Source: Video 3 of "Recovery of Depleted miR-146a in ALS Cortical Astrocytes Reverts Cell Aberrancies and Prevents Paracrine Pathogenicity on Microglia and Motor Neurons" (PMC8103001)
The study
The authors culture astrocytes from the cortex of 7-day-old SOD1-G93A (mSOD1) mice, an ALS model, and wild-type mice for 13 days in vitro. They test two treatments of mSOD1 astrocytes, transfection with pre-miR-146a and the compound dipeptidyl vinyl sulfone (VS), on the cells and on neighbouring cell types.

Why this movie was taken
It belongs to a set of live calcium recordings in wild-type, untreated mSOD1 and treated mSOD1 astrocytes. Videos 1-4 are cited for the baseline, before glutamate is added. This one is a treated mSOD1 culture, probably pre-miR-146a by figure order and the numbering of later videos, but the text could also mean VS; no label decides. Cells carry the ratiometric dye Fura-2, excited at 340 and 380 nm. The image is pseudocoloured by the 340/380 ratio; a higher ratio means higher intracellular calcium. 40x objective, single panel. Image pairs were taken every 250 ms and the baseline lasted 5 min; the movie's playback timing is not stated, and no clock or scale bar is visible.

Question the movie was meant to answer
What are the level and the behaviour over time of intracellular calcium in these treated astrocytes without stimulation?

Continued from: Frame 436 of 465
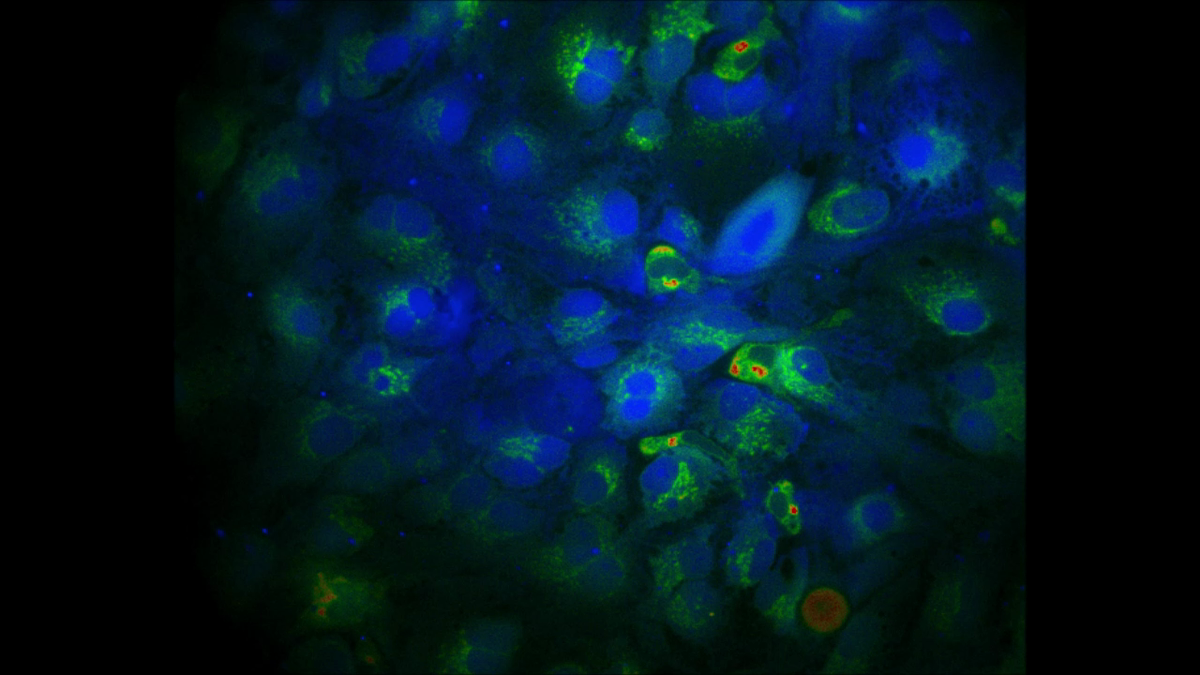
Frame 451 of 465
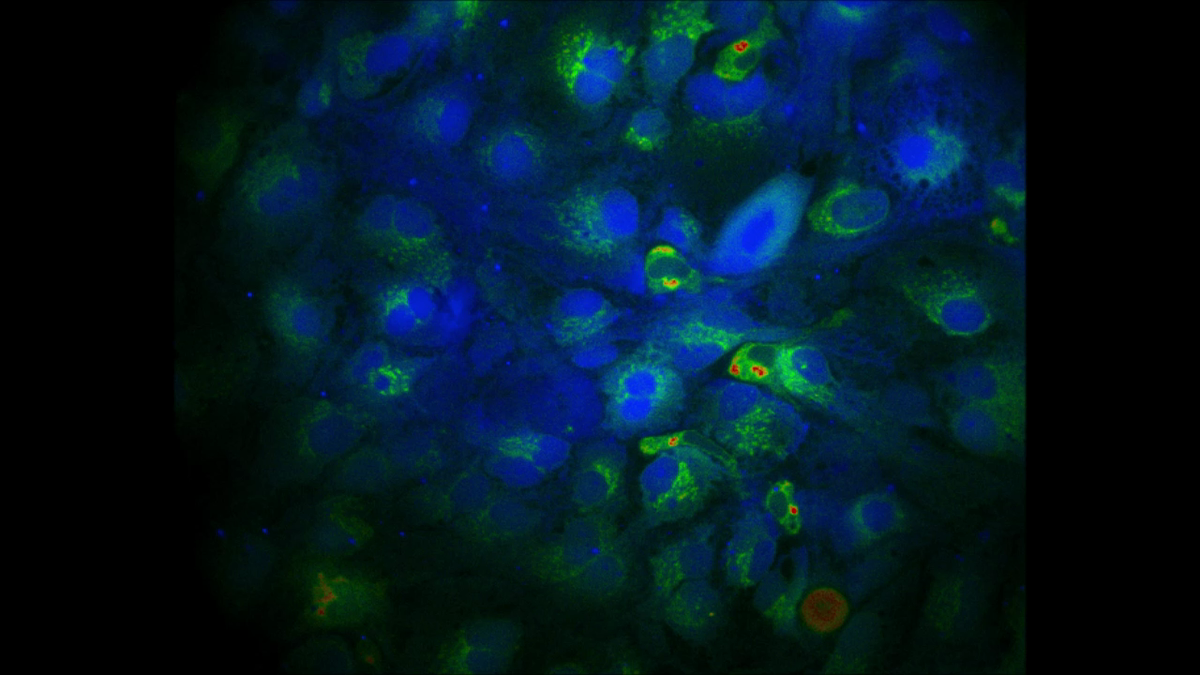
The flat astrocytes end close to rest. The cell at the field's edge begins to lose its raised calcium, and the oval, thread-filled cell beside the large oval cell may rise slightly, a change close to the grain. Neither the slender process nor the thin, flat cell shows a clear new transient, and no wave appears. If the movie spans the baseline evenly, this adds about 10 s, reaching roughly 4 min 50 s.

The compact cell near the rounded one keeps its blunt oval form, so its reshaping has paused. The lobed strand beyond the brightest compact cell also holds.

The rounded cell has kept its outline and high Fura-2 ratio throughout the record, with no blebbing or bursting. A cell whose membrane had just failed would normally leak free Fura-2, so this one may still be intact with lasting calcium overload, or already dead, with bound dye or autofluorescence. Its immediate neighbours stay low, so its state does not visibly disturb their calcium.

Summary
Cultured astrocytes hold cytosolic calcium low by pumping it out of the cell and into the ER, against leak and release. Most flat cells kept a low Fura-2 ratio, but one neighbouring group was active three times. The movie shows about 30 successive images, each held for 15 frames, so images are about 10 s apart if they span the 5 min baseline. On that basis, a slender process, an oval, thread-filled cell and a thin, flat cell rose in partly staggered order at about 0–20 s (frames 16–46), 2 min (frames 196–226) and 3 min 10 s to 3 min 40 s (frames 301–346). The third event went on to a further thin cell. This fits a small, recurrent intercellular wave. A cell at the field's edge and a small round cell also had separate rises.

Compact cells kept a high ratio and very high juxtanuclear spots while several changed shape gradually through the record, probably through actin.

The opening still (frames 1–15) comes from the end of the recording or just after it: cell shapes and field drift approach it steadily to the last image. The jump at frame 16 is therefore an edit, not fast movement.

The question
The movie answers partly. Resting calcium was low in most treated astrocytes, with sparse, modest, reversible activity in one group that recurred after about 70–120 s and in a few other cells. A minority kept a raised ratio, which may mean lasting calcium load or trapped dye. Absolute levels cannot be given without a calibrated ratio scale, and events shorter than the image spacing could be missed. Measured in the same way from the pseudocolour, rises above 25% touched about 5% of the sheet here, 8% in Video 1 and 60% in the noisier Video 2. If those are wild type and untreated mSOD1, as their order suggests, the treated culture is much quieter than untreated. One field each, and no label, cannot establish this or separate pre-miR-146a from VS.

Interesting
1. The same neighbours fire repeatedly, with the slender process clearing before the cell bodies. In other astrocyte cultures gap junctions and extracellular ATP carry calcium waves (PMC5640625). I am confident of the shared events, moderately confident of the order and unsure of the mechanism. Full-rate traces, gap-junction block, apyrase and IP3-receptor block would separate relay from a shared trigger.

2. The compact cells reshape while keeping their high ratio and spots. They could be microglia with dye-loaded lysosomes, or reactive astrocytes; I have low confidence in their identity, but high confidence that the gradual remodelling is real. Iba1 and GFAP staining after imaging, and LysoTracker, would test this.

3. The large oval cell holds an even, moderately raised ratio that drifts slowly down, with at most one faint rise during the second event. It may have a higher calcium set point or be a different cell state, but bleaching could cause the drift. Single-cell calibration with ionomycin and EGTA, unloaded controls and later marker staining would test it.

